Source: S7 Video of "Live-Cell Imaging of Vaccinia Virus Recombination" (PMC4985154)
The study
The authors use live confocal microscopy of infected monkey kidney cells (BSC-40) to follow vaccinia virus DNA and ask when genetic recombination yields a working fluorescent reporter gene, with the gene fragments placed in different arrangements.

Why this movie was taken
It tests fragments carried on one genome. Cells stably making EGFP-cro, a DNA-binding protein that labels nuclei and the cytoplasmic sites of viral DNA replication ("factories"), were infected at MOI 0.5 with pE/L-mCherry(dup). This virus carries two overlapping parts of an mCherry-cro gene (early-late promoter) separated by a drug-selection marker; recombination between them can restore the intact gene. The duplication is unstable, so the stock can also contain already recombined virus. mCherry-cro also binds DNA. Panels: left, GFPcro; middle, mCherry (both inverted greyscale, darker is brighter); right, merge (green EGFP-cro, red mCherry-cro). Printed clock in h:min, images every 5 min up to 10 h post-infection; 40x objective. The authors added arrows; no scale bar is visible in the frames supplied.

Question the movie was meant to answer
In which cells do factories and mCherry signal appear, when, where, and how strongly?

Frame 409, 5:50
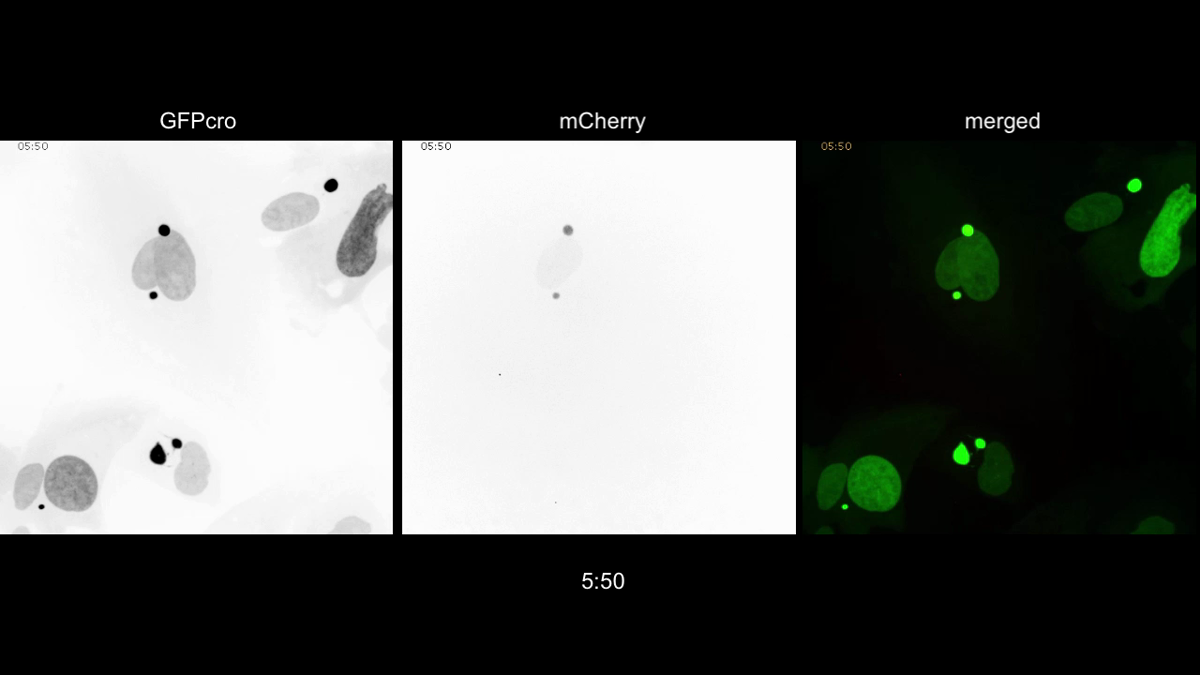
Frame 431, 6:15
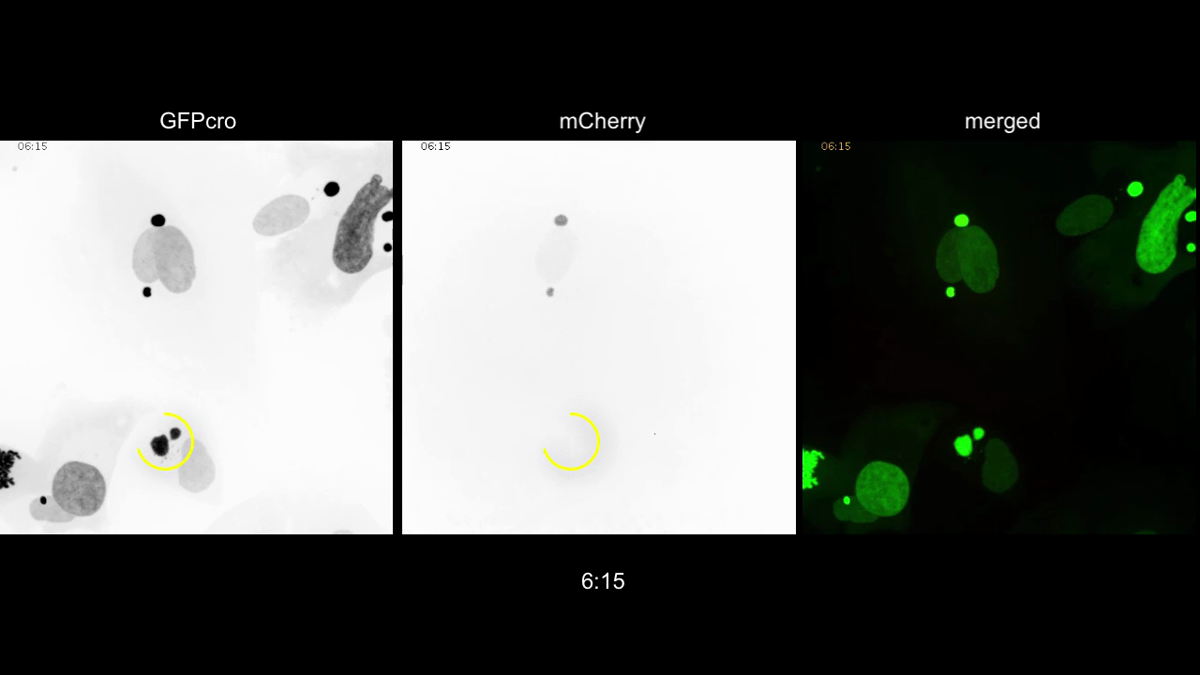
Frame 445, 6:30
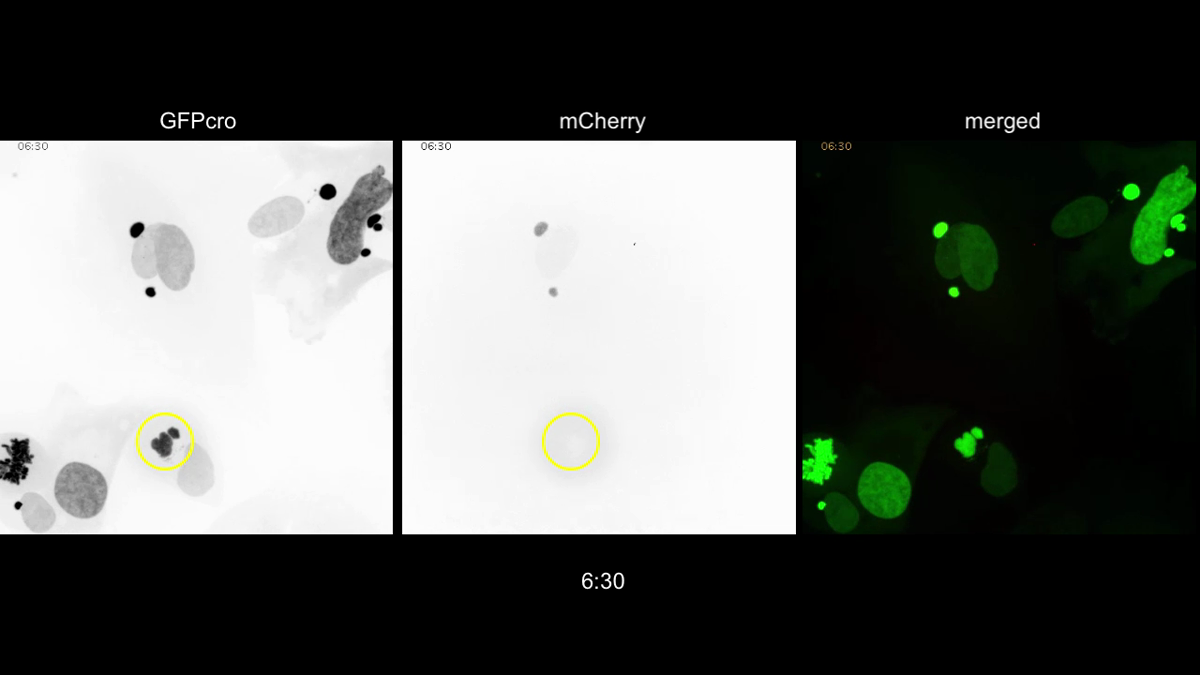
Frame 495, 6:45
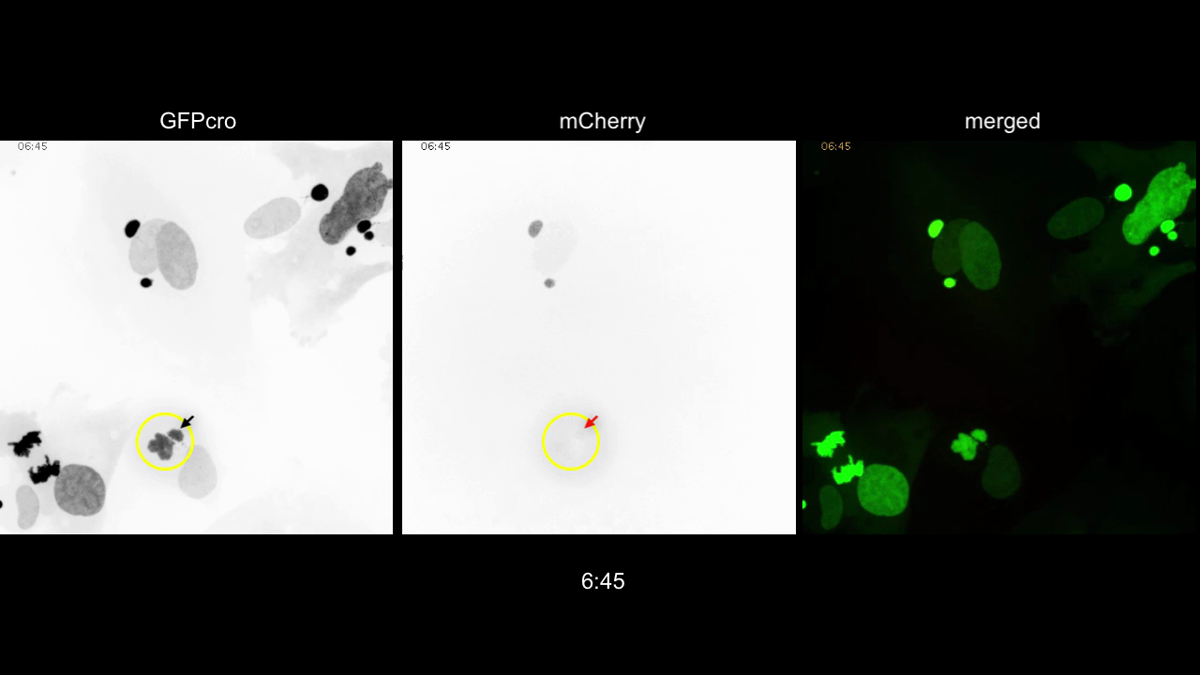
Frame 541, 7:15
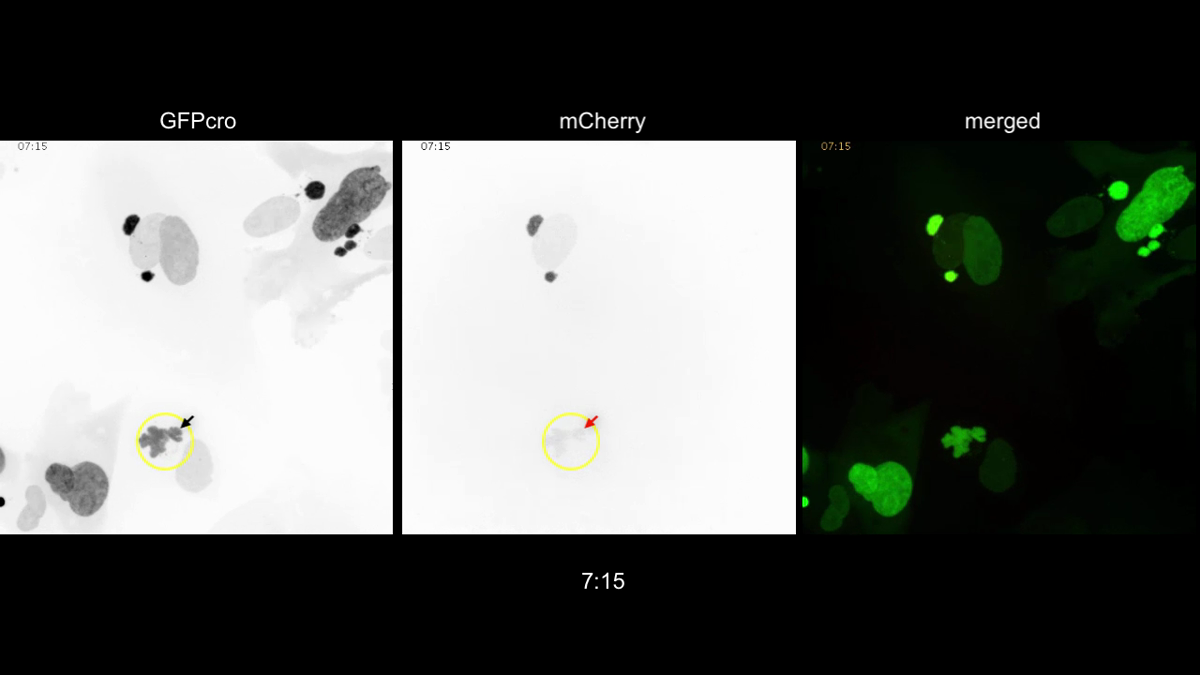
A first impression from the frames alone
Weak mCherry starts at a similar infection age in separate cells, and the early-expressing cell surges in the same window. Seen: the lower cell's factory first shows mCherry at about 6:55-7:15 and the upper-right factories from about 7:30. The late-starting fourth cell follows at about 8:10, roughly 3 h after its own first focus. The uppermost cell, positive since about 3:10, is nearly flat from 5:20 to 6:45, then climbs steeply, fastest after 7:30. Onset and surge fall close to when older factories lose their smooth outline. Inference: the delayed onset may be set by the switch to late expression and not by when recombination occurs. Intact genes could form hours earlier and stay undetected until the late promoter element fires. This weakens delay alone as evidence of recombination time, and makes plateau height a possible readout of intact copy number. Few cells, a delayed maturation signal and uneven background limit the case.

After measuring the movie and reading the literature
Late promoter timing may hide earlier gene repair
In three datable cells infected with a vaccinia virus carrying a split red reporter gene, weak red signal appears about 3 to 4.5 hours after the first viral DNA spots, when one already red cell also brightens sharply; this fits a late viral promoter switching on and does not show when the gene was repaired, as the source paper already says.

Vaccinia turns its genes on in stages, and this reporter's promoter works both early and late. A virus entering with an intact mCherry gene can glow early; one that repairs it later may have to wait for the late stage. The first reader saw weak onset in several cells and a surge in the early-positive cell in one window, and inferred that the late switch, not recombination, sets the delay.

What cannot be tested comes first. No movie measures an intact DNA junction, and no early-only or late-only promoter was put on the duplication, so earlier repair remains inferred. Aligning by infection age, which could be run, did not clearly help: 3 of 3 datable delayed cells in S7 turn on at about 3.0, 3.6 and 4.3 h, a spread much like that in clock time, and in S3 upturns do not sort by first focus.

The events themselves are seen. The lower cell gains signal from 6:45-6:50, the datable upper-right cell by 7:30-7:45 in a corner at its display floor, and the fourth cell from 8:05-8:10. The one early-positive cell is flat from 5:20 to 6:40, then climbs at 70, 135 and 166 grey levels per hour and saturates from 7:50. It is not positive at 3:10. The proposed link to loss of smooth outline fails: the fourth factory stays compact through its rise and the upper one is smooth when it starts to climb.

The best control is S3, whose virus needs no recombination. There 6 of 6 cells slow and then accelerate at least five-fold, at ages of about 2.4-4.6 h; an almost flat pause occurs in only about half. My earlier, tighter age range rested on mistaken first foci and is withdrawn. Promoterless S1 stays near zero by a measure that exceeds 100 in S3, and the one S8 cell traced turns on about 3.4 h after its factory mark. This supports promoter gating but does not prove it.

It is not new. The paper says recombinants cannot be seen before late expression, that their formation time is uncertain, and that they are already assembled when the late promoter fires. Fig 5A uses these cells; Fig 6 plots 12 late onsets near 3.4 h. A 2022 review repeats the argument. Figs 1-4 add no intensity trace. What remains is a measured two-step rise expected of an early-late promoter. The paper's case for delay compares cis with trans, so it is not weakened.

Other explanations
1. Repair itself finishes just before the signal and sets the delay (about 12%). For: no junction is timed, and onset ages scatter by 75 min among 3 cells. Against: intact-gene S3 cells surge in an overlapping window (6 of 6), and plasmid and dup recombinants have the same timing (Fig 6).
2. Repair and late transcription both follow replication progress, so they coincide (about 5%); not separable here.
3. Factory loosening turns the signal on (about 2%). For: lower cell loosens before onset. Against: fourth factory is compact throughout its rise; the upper climbs while smooth.
4. Clock-time or imaging change at about 7 h (about 1% alone). For: 5 of 6 S3 upturns cluster at 6:45-7:40 despite first foci from 3:10 to 4:20. Against: S7 onsets run 6:45-8:10, S3 cell B turns up at 8:00-8:15, S1 stays flat, and S3 and S7 are separate recordings.
5. Bleed-through or displacement of GFP-cro by mCherry-cro: S1 is blank at high GFP. Protein passing from the bright upper cell to others: not tested.

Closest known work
PMC4985154 (source, opened): nearest; same movie, delay and inference. Left over: only the measured slow-then-surge trace.
PMC9415595 (2022 review, opened by passage): dup signal appears about 3.3 h after factories when late expression starts, from genes formed after the early element was silenced and before the late one was activated. Same interpretation in print. It says the late red signal shows up 'in abundance', while S7 and the source paper show it weak.
PMC6964908 (Kieser 2020, opened by passage): same assay in co-infection, signal after late onset; differs in trans arrangement and focus on factory mixing.
PMC6963416, PMC3741161 (openings in search results only): engineered early/late promoters; not tests of this claim.

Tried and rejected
- S3 ages of 3.1-4.2 h from a check: withdrawn. The automatic first focus for A and D was nucleus texture, and others came late. A check rechecks by eye; the range widens to about 2.4-4.6 h.
- A flat plateau in all S3 cells: rejected. Slowest slopes are 1-2/h in B and C and 9/h in A, but 11, 14 and 16/h in D, E and F, so those slow and do not stop.
- Plateau height as copy number: the fourth cell is still rising at 10:00, UR1 is floor-clipped, the upper cell saturates.
- Loss of outline as trigger: fails in the fourth cell.
- First fourth-cell trace was contaminated by the mitotic neighbour and panel edge; tight mask used.
- First S1 control read up to 21 because the timestamp lies in both panels; cropped repeat is about 0.
- Upper-cell values before about 4:30 in a check jump between foci; not used. S3 cell C late values in a check are lost tracking.
- S8 trace swings to about +2.4 at 6:00-6:10 before settling below 0 again, so 2.4 at 7:30 alone is not above noise; the sustained rise starts at 7:30-7:50.
- S4 whole-field signal stays below 5; direction only.

